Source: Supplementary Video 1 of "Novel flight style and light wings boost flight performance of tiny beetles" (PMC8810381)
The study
The authors combine microscopy, high-speed filming and computer flow simulation to study how one of the smallest beetles, Paratuposa placentis (body about 0.4 mm long), flies. It has a pair of bristled, feather-like wings and a pair of elytra (hardened wing covers).

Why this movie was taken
It is raw footage of one wild-caught adult, individual PP2, flying freely in a closed 20 mm glass-walled chamber holding 20–30 beetles. PP2 was among the recordings chosen for relatively slow flight close to hovering. No treatment or stain; the beetle is seen in infrared light, with lamps placed opposite the cameras. The two panels are synchronized views of the same flight from two cameras at right angles, both level with the horizon. Recorded at 3,845 frames per second, 20 µs shutter; the playback rate is not stated. Scale bar 1 mm (left panel). A 'ms' label is printed in the first frame, without a readable number.

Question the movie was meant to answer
How do the wings, elytra and body move during flight in this beetle?

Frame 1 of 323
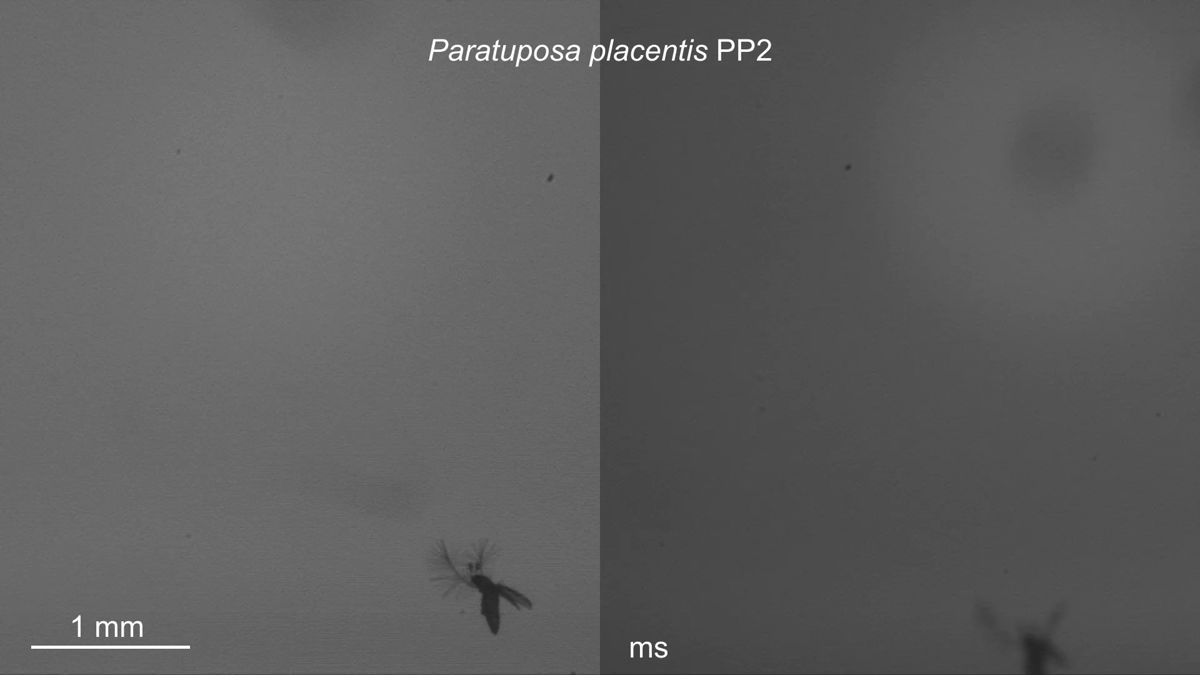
Paratuposa placentis flies with a body of about 0.4 mm, small enough for air viscosity to matter strongly (a Reynolds number around 10). Each hindwing is a narrow blade on a stalk, fringed with long bristles. In other tiny insects, such fringes drag enough air in their gaps to act as a leaky paddle while weighing far less than a membrane. Thoracic flight muscles, as in other beetles, drive the wings, and the elytra open to free them. Larger beetles usually hold the elytra open or beat them with modest amplitude. The recording asks how wings, elytra and body move together here, and whether the elytra are just covers held aside or help balance the forces of the stroke.

The beetle is already airborne, with its body steep and head up, a posture compatible with slow, near-hovering flight. Both bristled wings are unfolded and spread around the head end, their individual bristles fanned out, while the elytra are opened away from the abdomen on the opposite side of the body. The orthogonal view, defocused and cut off at the abdomen, shows two appendages raised in a V, probably the wings. A single 20 µs exposure freezes this posture, so stroke direction and climb cannot yet be judged.

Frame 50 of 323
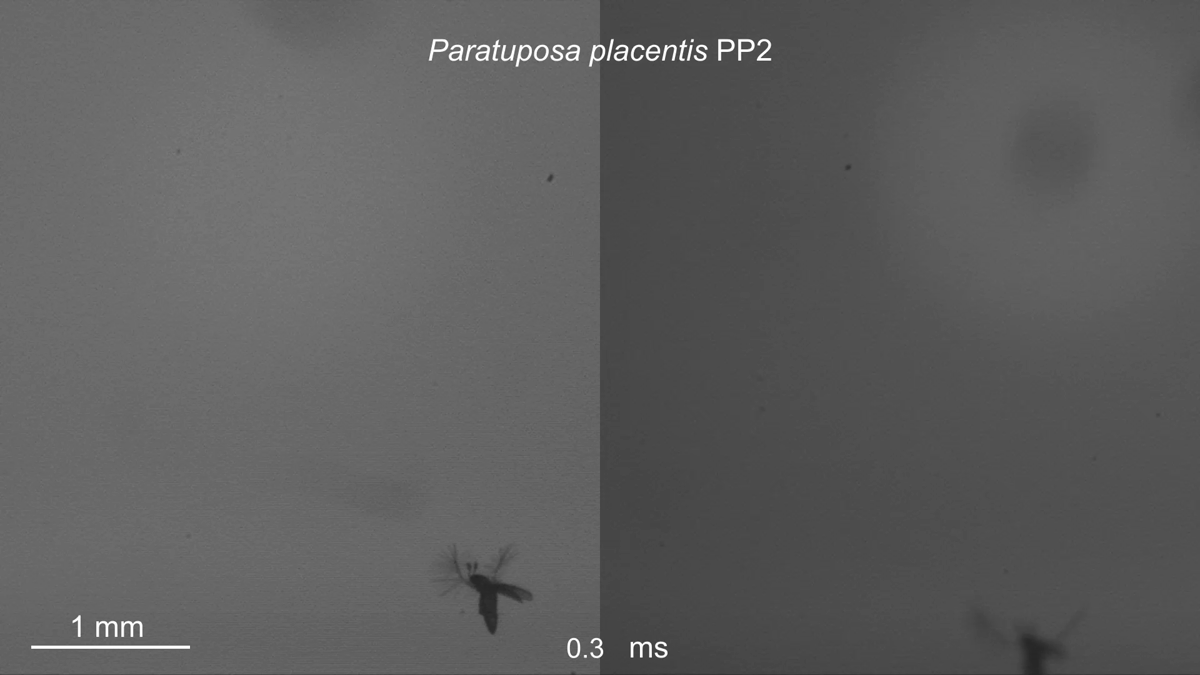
The beetle moves its bristled wings and elytra together while its body hardly shifts. The on-screen clock reads 0.3 ms, about one camera interval, so this is a small slice of a wingbeat. The wings separate: the wing nearer the elytra swings away from the two clubbed antennae between the wings, and the V in the orthogonal view widens. Their bristles stay fanned, so each wing probably keeps working as a broad, leaky paddle.

Over the same step the elytra lift further from the abdomen, by very roughly 10–15°. This argues against covers simply held aside and suggests that they move with the stroke. Because the elytra project on the opposite side of the body from the wings, their motion could offset the pitching moment the wings impose. The steady body fits that idea but does not test it, since so short an interval would allow little rotation anyway. Two postures cannot tell whether this is an upstroke or a downstroke.

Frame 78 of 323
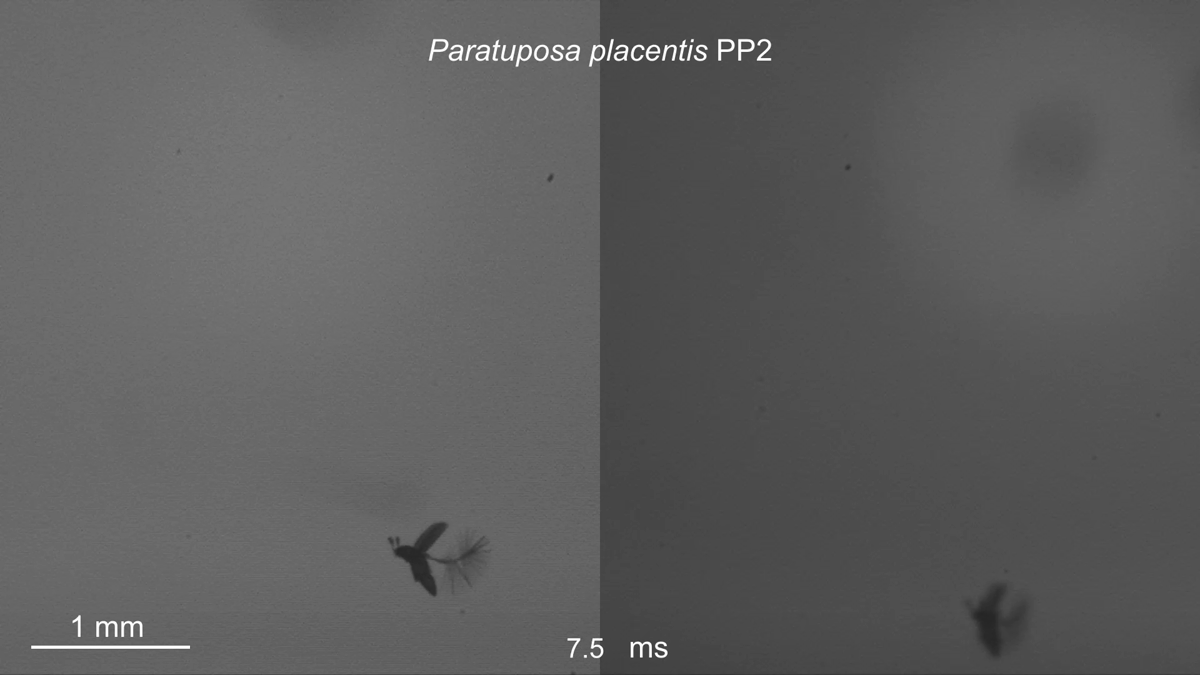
The beetle completes about one wingbeat: the posture at 1.6 ms returns at 7.5 ms, giving a period near 6 ms, or roughly 170 beats per second. The two wings travel together in a broad loop. They sweep over the head to a low position behind the back, rise there, cross to a low position on the ventral side, then rise in front of the head. This resembles a wide figure of eight, with two descents that probably push on viscous air and two rises that probably recover the wing.

The elytra beat at the same frequency, opening as the wings swing dorsally and folding toward the abdomen as they swing ventrally. The two pairs therefore rotate in opposite senses about the body, strengthening the case that the elytra act as an inertial counterweight. Balance is incomplete: the body, steady over the earlier brief step, visibly rocks by roughly 25°. It also travels about 0.3 mm ventrally in the first view and 0.15 mm upward per beat. The ventral drift need not mean a net ventral force, since a steady drift can persist by momentum.

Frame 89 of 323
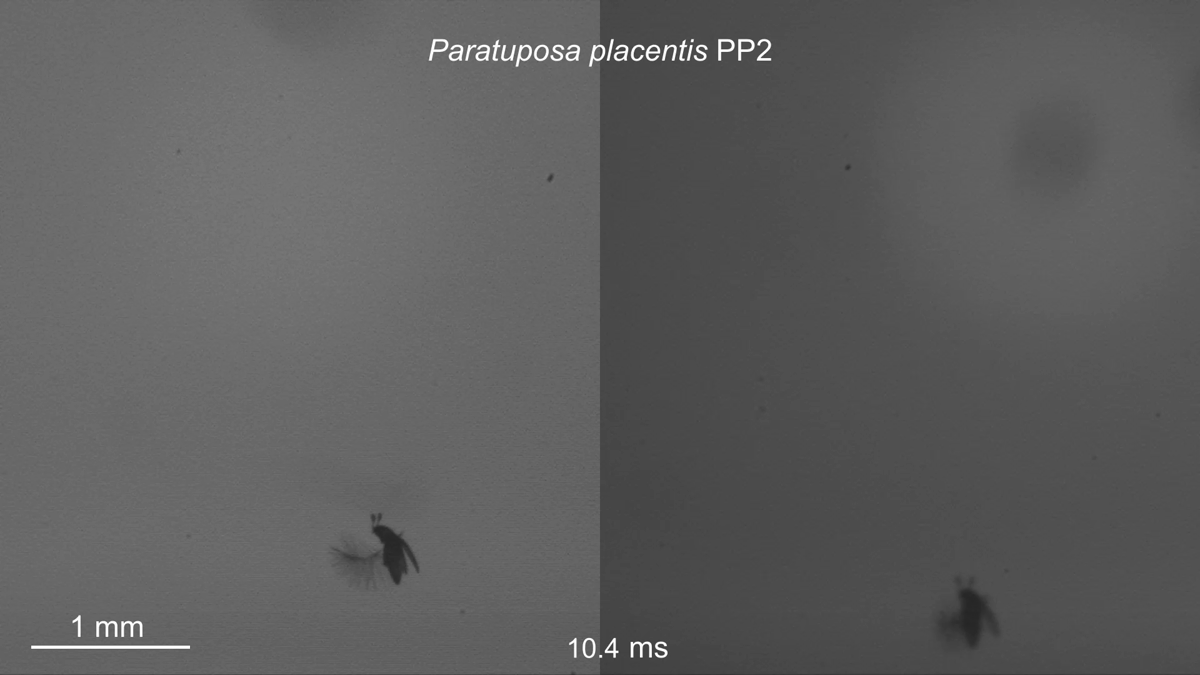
The beetle makes the ventral half of its wingbeat: the wings rise behind the back, then drive down on the belly side. From 7.5 to 8.6 ms the bristled fans lift with their plane steep, slicing nearly edge-first through the air. They spread overhead at 8.8 ms, lie flat at 9.4 ms, thin lines in both views, and are low ventrally by 9.9 ms. Descending broadside, each leaky fan probably pulls against viscous drag to support weight, whereas the edge-first rise costs less. This strengthens the earlier reading of recovery and power phases; the body also shifts slightly upward around the descent.

The elytra stay open during the rise, then close with the descent, nearly reaching the abdomen by 10.4 ms. The body meanwhile pitches head-up by roughly 20°, opposite to the wings' swing, as recoil would predict. Closing elytra should push the body the other way, so they probably limit this pitching, although nothing here shows its size without them.

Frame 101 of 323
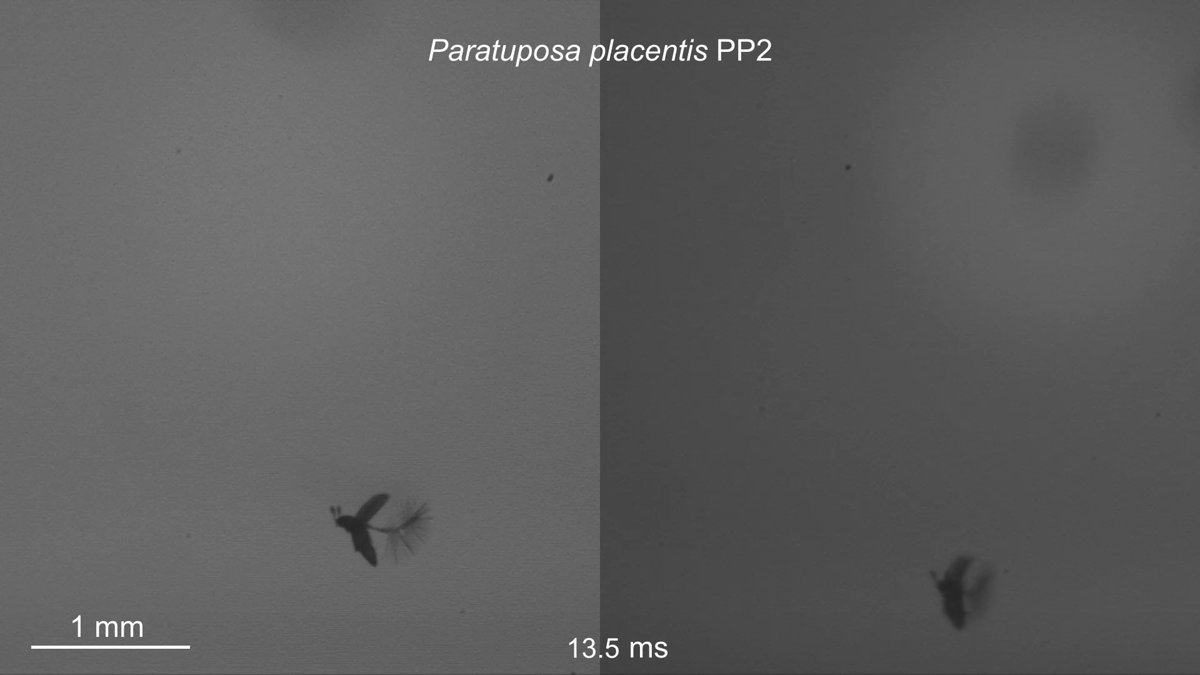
The beetle makes the dorsal half of its wingbeat, returning by 13.5 ms to roughly the 7.5 ms posture and supporting a period near 6 ms. The bristled wings rise edge-first on the ventral side, form a V over the head at 11.4 ms, and drop flat, as thin lines, at 12 ms. By 12.5 ms they are low behind the back, then turn steep and begin rising. This second broadside descent probably also supports weight by viscous drag, with the edge-first rises as recovery.

The elytra swing from about 25° to just over 100° from the abdomen, fastest as the wings sweep dorsally, against the wings' rotation. That large, well-timed motion is what a counterweight needs. The body stays fairly steady until 12 ms, then pitches head-down by about 25°. Upward drag applied behind the back could cause this, as could inertial recoil; that pitching outlasts the descent may reflect carried-over rotation. Elytral opening should oppose it, but the movie cannot measure how much.

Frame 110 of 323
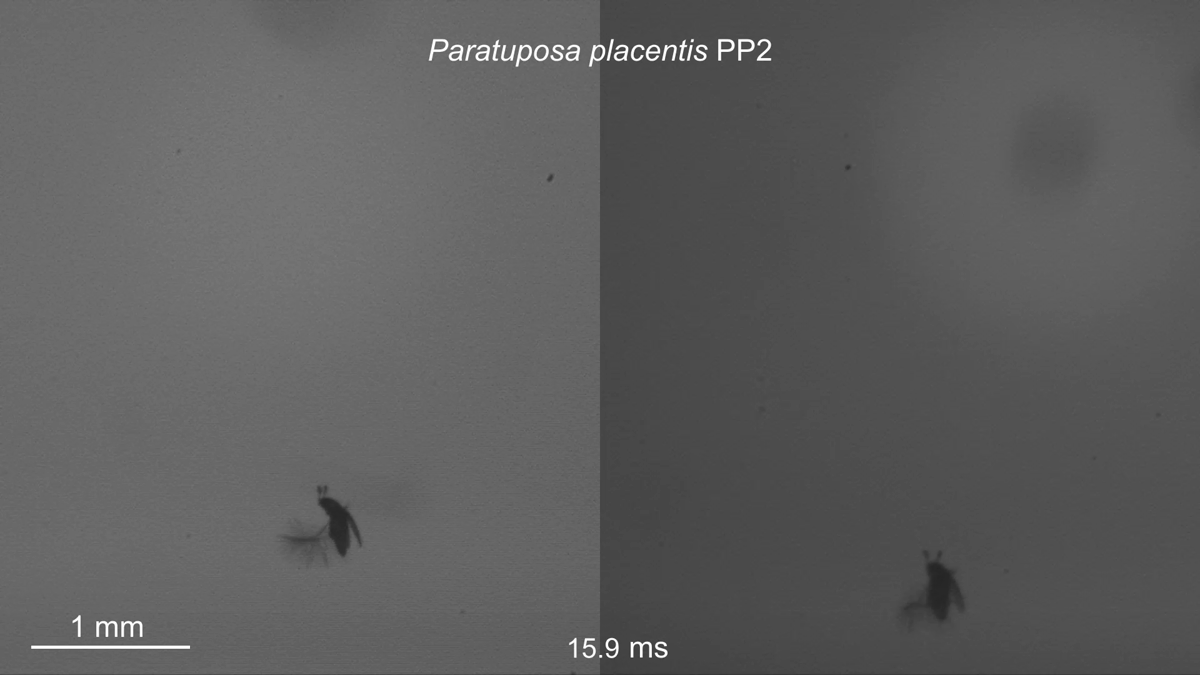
The beetle repeats the ventral half of its wingbeat. The wings form the overhead V at 14.6 ms, lie flat at 15.1 ms and are low ventrally at 15.6 ms, each close to 5.7 ms after the same posture in the previous beat. That refines the frequency to about 175 per second and suggests a stable motor rhythm. By 15.9 ms the bristled fan has turned from a narrow profile to a broad, steep one with little further travel, probably setting it edge-first for the next rise.

The elytra hold about 100° from the abdomen while the wings rise, then fold to roughly 60–70° at 15.1 ms and 10–15° by 15.9 ms. Their closure therefore accompanies the wings' descent and ventral sweep. The trunk starts turning head-up at about 14 ms, while the wings are still rising, and pitches by roughly 20° in all, somewhat more than half of it after the wings have flattened. Recurrence of this sequence supports coordinated counter-rotation, although the size of the elytra's contribution remains unmeasured.

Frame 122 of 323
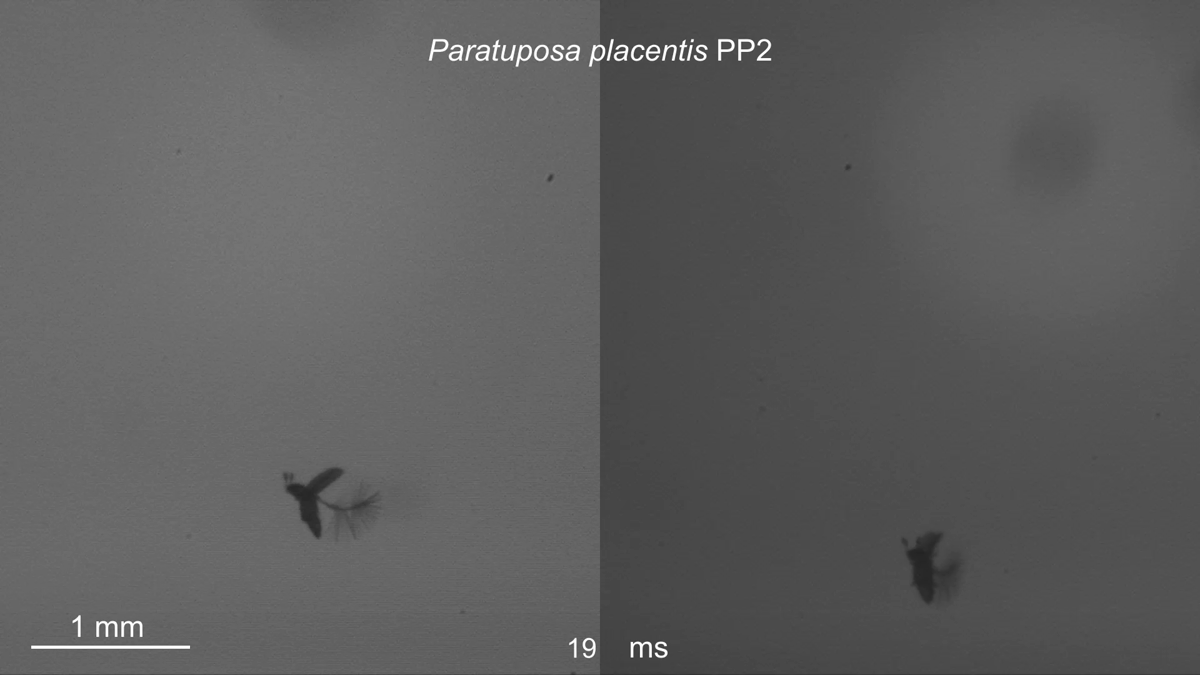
The beetle makes another dorsal half-beat, and both appendage pairs keep their sequence. The bristled wings rise ventrally with the fan steep, form the overhead V at 17.4 ms, flatten behind the back by 17.9 ms, then turn broad side into view at 18.5 ms and start lifting by 19 ms. The flat posture recurs about 5.9 ms after its previous appearance, so the rhythm holds within the frame sampling.

The elytra open slowly during the rise, then swing from about 35° to 80° between 16.9 and 17.9 ms, as the wings cross dorsally, ending near 100°. Elytra belong to the mesothorax and hindwings to the metathorax, so this repeated timing needs coupling. In most beetles the elytra are moved passively through the mechanical link between those segments [PMC9975656], so shared thoracic deformation is likely here too, although the movie cannot show it.

The body pitches head-down by roughly 20°, mainly after 17.9 ms, once most elytral opening is done, which fits limited counterbalancing. It also climbs about 0.1 mm, about half of it around and after the flat descent, supporting weight-bearing drag in that phase.

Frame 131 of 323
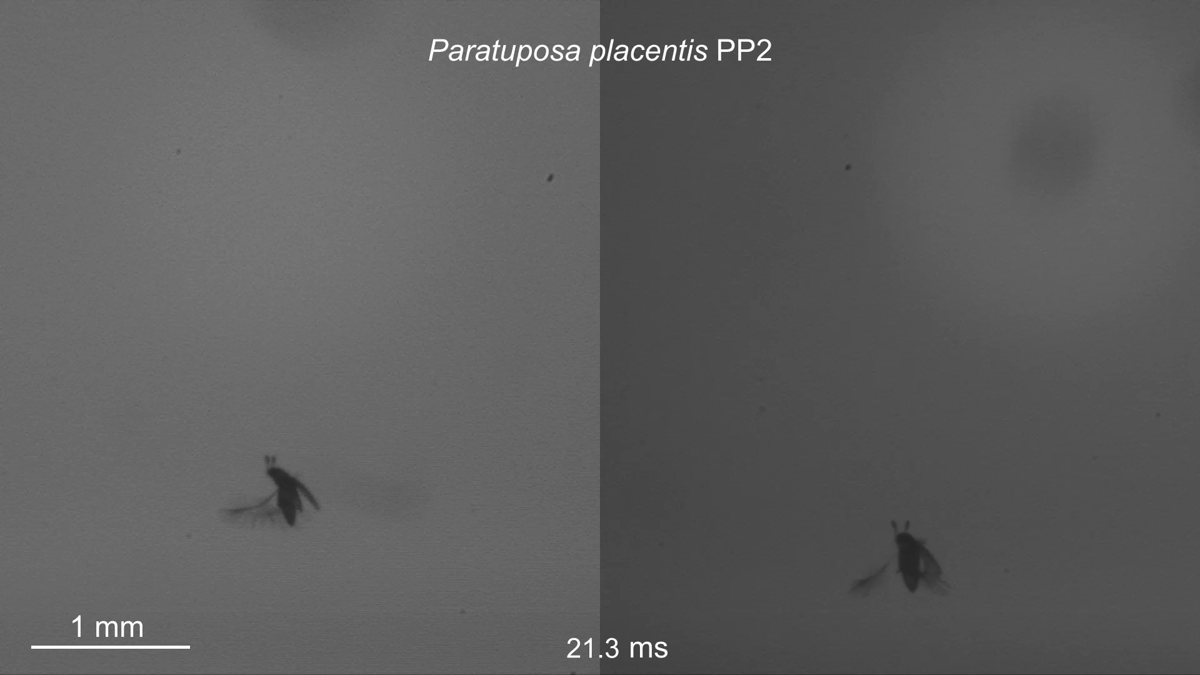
The beetle makes its fourth ventral half-beat on schedule: wings in the overhead V near 20.4 ms, flat at 20.8 ms and low ventrally at 21.3 ms, each about 5.7 ms after the last. The stroke is uneven in speed. The steep fans rise behind the back over more than 1 ms, then whip over the head to the belly side in under 1 ms. When viscosity strongly shapes drag, speed alone yields less force asymmetry than in fast, inertial flow, so the switch from edge-first to broadside travel probably supplies much of it.

The elytra stay near 100° through most of the rise, begin closing around the V, and fold to about 20° by 21.3 ms. The body still tips slightly head-down until 19.8 ms, then reverses by about 15–20°, starting while the wings are still rising. The trunk climbs about 0.08 mm, at only about 0.02 m/s during the rise but about 0.06 m/s as the wings descend, as expected if broadside drag supports weight in descent. Recoil from the closing elytra could add to that faster climb.

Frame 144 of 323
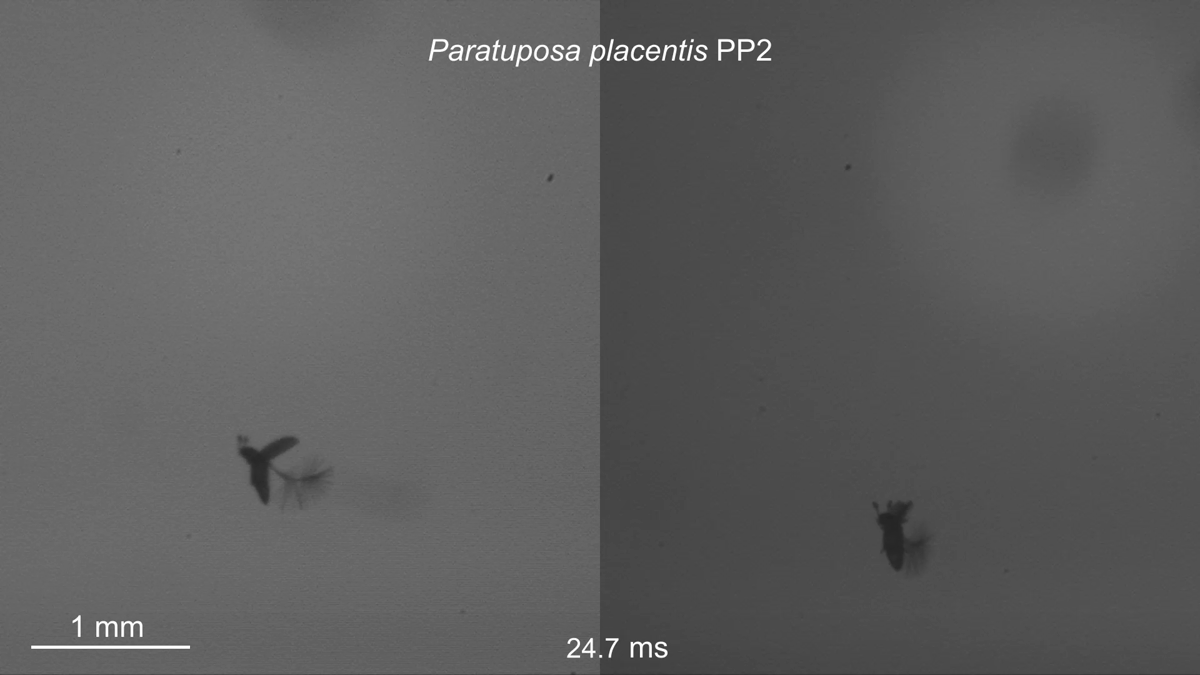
The beetle makes its fifth dorsal half-beat, and its trunk stays steadiest while both appendage pairs cross dorsally at speed. The bristled wings rise edge-first on the ventral side, form the overhead V at 22.9 ms, lie flat behind the back at 23.7 ms, then turn their fans steep by 24.2 ms and begin lifting. The flat posture recurs about 5.8 ms after the last, so the motor rhythm holds.

The elytra keep folding until about 21.8 ms, after the wings have bottomed out, while the trunk completes another 15° or so of head-up turning by 22.4 ms. The elytra then open from about 40° to 75° as the wings cross dorsally, reaching roughly 100° by 24.7 ms. The body changes pitch little during that crossing, then tips head-down by about 20° as elytral opening slows. Probably the opening elytra take up part of the wings' recoil, leaving more for the body once they slow, though drag from the dorsal descent could also produce this tipping.

The beetle climbs about 0.12 mm across the interval, continuing its slow ascent.

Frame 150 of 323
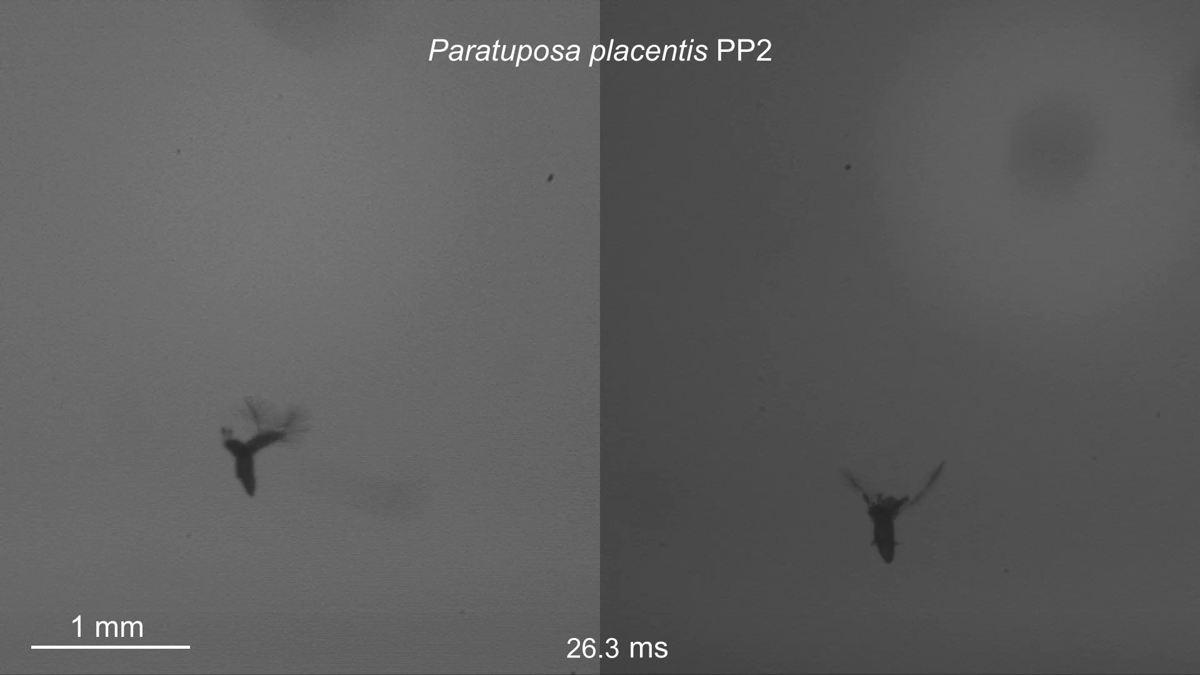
The beetle recovers its wings behind the back, resetting them for the next ventral power phase. The bristled fans rise steeply over about 1.5 ms, slowly until 25.5 ms and faster afterwards, then open into the overhead V at 26.3 ms, about 5.9 ms after the last. Until 25.7 ms the two fans largely overlap in both orthogonal views, so the wings probably travel close together before separating. Closely paired, edge-first fans should share disturbed air and meet less viscous drag than two widely spaced ones, although the body could hide part of a wing.

The elytra stay wide open during most of the rise and close by only about 10° as the V forms, so their large swing is reserved for the wings' fast crossing. The body pitches little and climbs about 0.05 mm. Since rising wings should push the body down, this climb probably reflects upward momentum from the previous descent, and does not show that the rise itself makes lift.

